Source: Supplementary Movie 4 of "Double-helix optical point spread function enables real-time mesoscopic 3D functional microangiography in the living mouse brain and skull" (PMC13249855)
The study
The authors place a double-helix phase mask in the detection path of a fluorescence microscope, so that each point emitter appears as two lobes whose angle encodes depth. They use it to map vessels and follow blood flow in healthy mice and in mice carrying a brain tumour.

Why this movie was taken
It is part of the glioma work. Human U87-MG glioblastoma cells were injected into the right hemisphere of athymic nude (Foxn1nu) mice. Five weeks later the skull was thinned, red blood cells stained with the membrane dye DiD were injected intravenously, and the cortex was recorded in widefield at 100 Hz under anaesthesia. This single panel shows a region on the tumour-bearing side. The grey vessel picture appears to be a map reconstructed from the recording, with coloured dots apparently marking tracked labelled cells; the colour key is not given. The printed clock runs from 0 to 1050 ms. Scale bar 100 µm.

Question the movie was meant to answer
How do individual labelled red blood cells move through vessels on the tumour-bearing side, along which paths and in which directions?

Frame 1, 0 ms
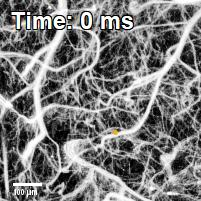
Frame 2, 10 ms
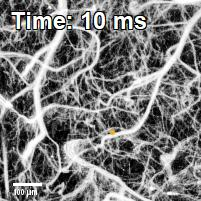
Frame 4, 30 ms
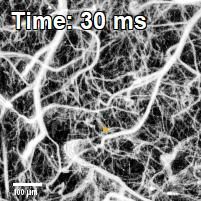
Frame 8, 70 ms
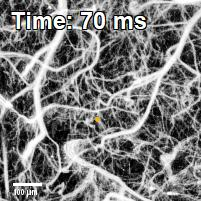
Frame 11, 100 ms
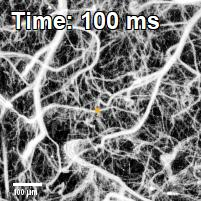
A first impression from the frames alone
The strand carrying opposite flow may be a drainage divide linking two outlets of the same vein. Seen: the first cell leaves the strand through the tight loop and collecting branch and turns into the trunk at the confluence. The second crosses the same strand in reverse and enters the same trunk at its narrow end, on course for that confluence. In projection the two routes form a closed polygon with the strand as one side, and both ends of the strand lead to one venous trunk. Inference: if it is one vessel, its pressure difference is set by two venous outlets and could be very small, so a slight change in one side flow would flip its direction while both ends keep draining. That would make reversal a product of network position, needing no stalled or leaky vessel. The notes mention near-equal pressures but do not identify this shared-drain geometry. An unseen feeder must enter the polygon, and the source of the first cell is unknown.

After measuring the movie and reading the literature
Opposite blood-cell paths draining into one tumour-side vein
In one movie, one tracked red blood cell goes up and another, half a second later, goes down the same 50-micrometre strand, by routes that appear to join one vein, but the flat movie cannot tell a single reversing vessel from two vessels lying over each other.

The deciding tests, track depth and pooled signed speeds, cannot be run on this movie. What follows rests on two cells, one in each direction, in one strand.

I tracked both dots. Cell 1 climbs the strand, rounds a tight loop, follows the collecting branch and reaches the trunk at the confluence. About half a second later cell 2 descends the strand, enters the trunk's narrow end and runs up it, but its track ends 70-100 µm short of the confluence. So one of two cells is seen to arrive. Over the shared stretch the tracks differ by 2.0 ± 4.0 µm, less than the dots can resolve.

Three details narrow the first reader's picture. The shared stretch is only about 50 µm, and the paths part at both ends. Cell 1's first frames already run against cell 2's later direction on the trunk's upper edge, where a thin parallel vessel is visible. And cell 1 crosses the transverse vessel rather than using its apparent direct link to the branch. Stacked vessels would give this. So could an H-shaped bridge with two unseen feeders. Against stacking, neither the offset nor the brightness profiles resolve two lumens, and the authors, who tracked in 3D, call it one segment.

The shared outlet has some support: in the paper's direction map trunk and branch have one colour and merge. The mechanism has less. The cells travel at 1.02 and 0.59 mm/s. In a bridge with assumed diameters these need about 1.4 and 0.8 mmHg of opposite sign and a multiple-fold change in feeder balance, which argues against a slight change being enough. Cause, connectivity and constancy of the outlets are untested.

The source paper reports the opposite motion, in text and Fig. 6g, citing this movie. By landmarks 6g is this strand rotated, and its 30 µm bar disagrees with the movie's by about 2.3 times. Two-way histograms at nearby p5 and p6 pool direction without depth or time. The drainage geometry is not discussed. The Methods note that vessels close in depth can be fused at crossings.

Reversal in a 'redundant' bridging vessel is already predicted in tumour-motivated theory (PMC11757897, PMC9270315). Ten open-access searches gave no in vivo counterpart.

My commitment (inference): overlapping vessels about 50%, a truly reversing vessel 30-35% (20% with the full shared-drain account), linking error about 10%, other about 5%. It is a plausible case of a known idea that awaits a depth check.

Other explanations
1. One bridging vessel that truly reversed, with both outlets reaching one vein (the reader's reading). About 30-35% for a reversing vessel; about 20% with the full shared-drain account.
For: each end has one inflow and one outflow leg, as an H-bridge needs; single-peaked strand profile; trunk and branch share a colour and join one tree in Fig. 6f; the authors' one-vessel claim; two-way histograms at nearby p5 and p6.
Against: no depth; 1 cell per direction; the X-shaped divergence; opposed motion beyond the strand. The 'slight change' part is not supported: with assumed diameters and constant viscosity, the two speeds need about 1.4 and 0.8 mmHg of opposite sign, and a swing in feeder balance of about 5 mmHg (5-95% 3-8), 2-6 times what the loop flow of cell 1 would produce. Order of magnitude only. The two unseen feeders set the strand pressure as much as the drain does.

2. Linking or pairing error joining different cells in a dense field. About 10%.
For: the Methods text I read gives no linking limits; steps round the loop are uneven.
Against: tracks are smooth (jitter 1.8-2.5 µm) and largely follow visible vessels.

3. Stall, leaky vessel or pulse phase. About 5%; no stall is seen in either track, but flow between 280 and 790 ms is not shown.

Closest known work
PMC13249855 (source, opened): same strand, same opposite motion; no drainage geometry.

Nearest for the mechanism: PMC11757897 (opened at passages). Theory linking changing flow direction in 'redundant' vessels with multiple equilibria, including states with significant flow either way. Same: reversal from network position, with no stall or leak. Differs: no tracked cells.

PMC9270315 (opened at passages). Theory of a redundant vessel joining two main branches; its flow may be zero, go either way, or oscillate; proposed for unsteady tumour flow. Differs: mathematical, haematocrit feedback.

PMC6750893 (not opened; abstract opening only): RBCs balance flow at cortical bifurcations; related, not reversal.

What is left as new: only the 2D drainage layout around one strand, seen with 2 cells. Ten searches of open-access titles and abstracts found no in vivo glioma example of a bridge to one vein.

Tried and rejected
- Lateral-offset test for two lumens: 2.0 ± 4.0 µm, did not support two lumens.
- Brightness profiles across the strand: one single-peaked, one broad with a shoulder; no resolved pair.
- Movie 3 as a baseline for chance opposite overlaps: 9 tracks, then 16 with a wider gate and 0 opposite; jagged, not usable.
- Treating p5 as the strand itself: two registrations differ (about 16 and 35 µm), not claimed.
- Near-zero pressure in the strand: not supported by the speeds, but the model rests on assumed diameters.
- Not run, because the data are not in the movie: depth of each track, signed speed against time for all tracks, outlet flow before and after the reversal.

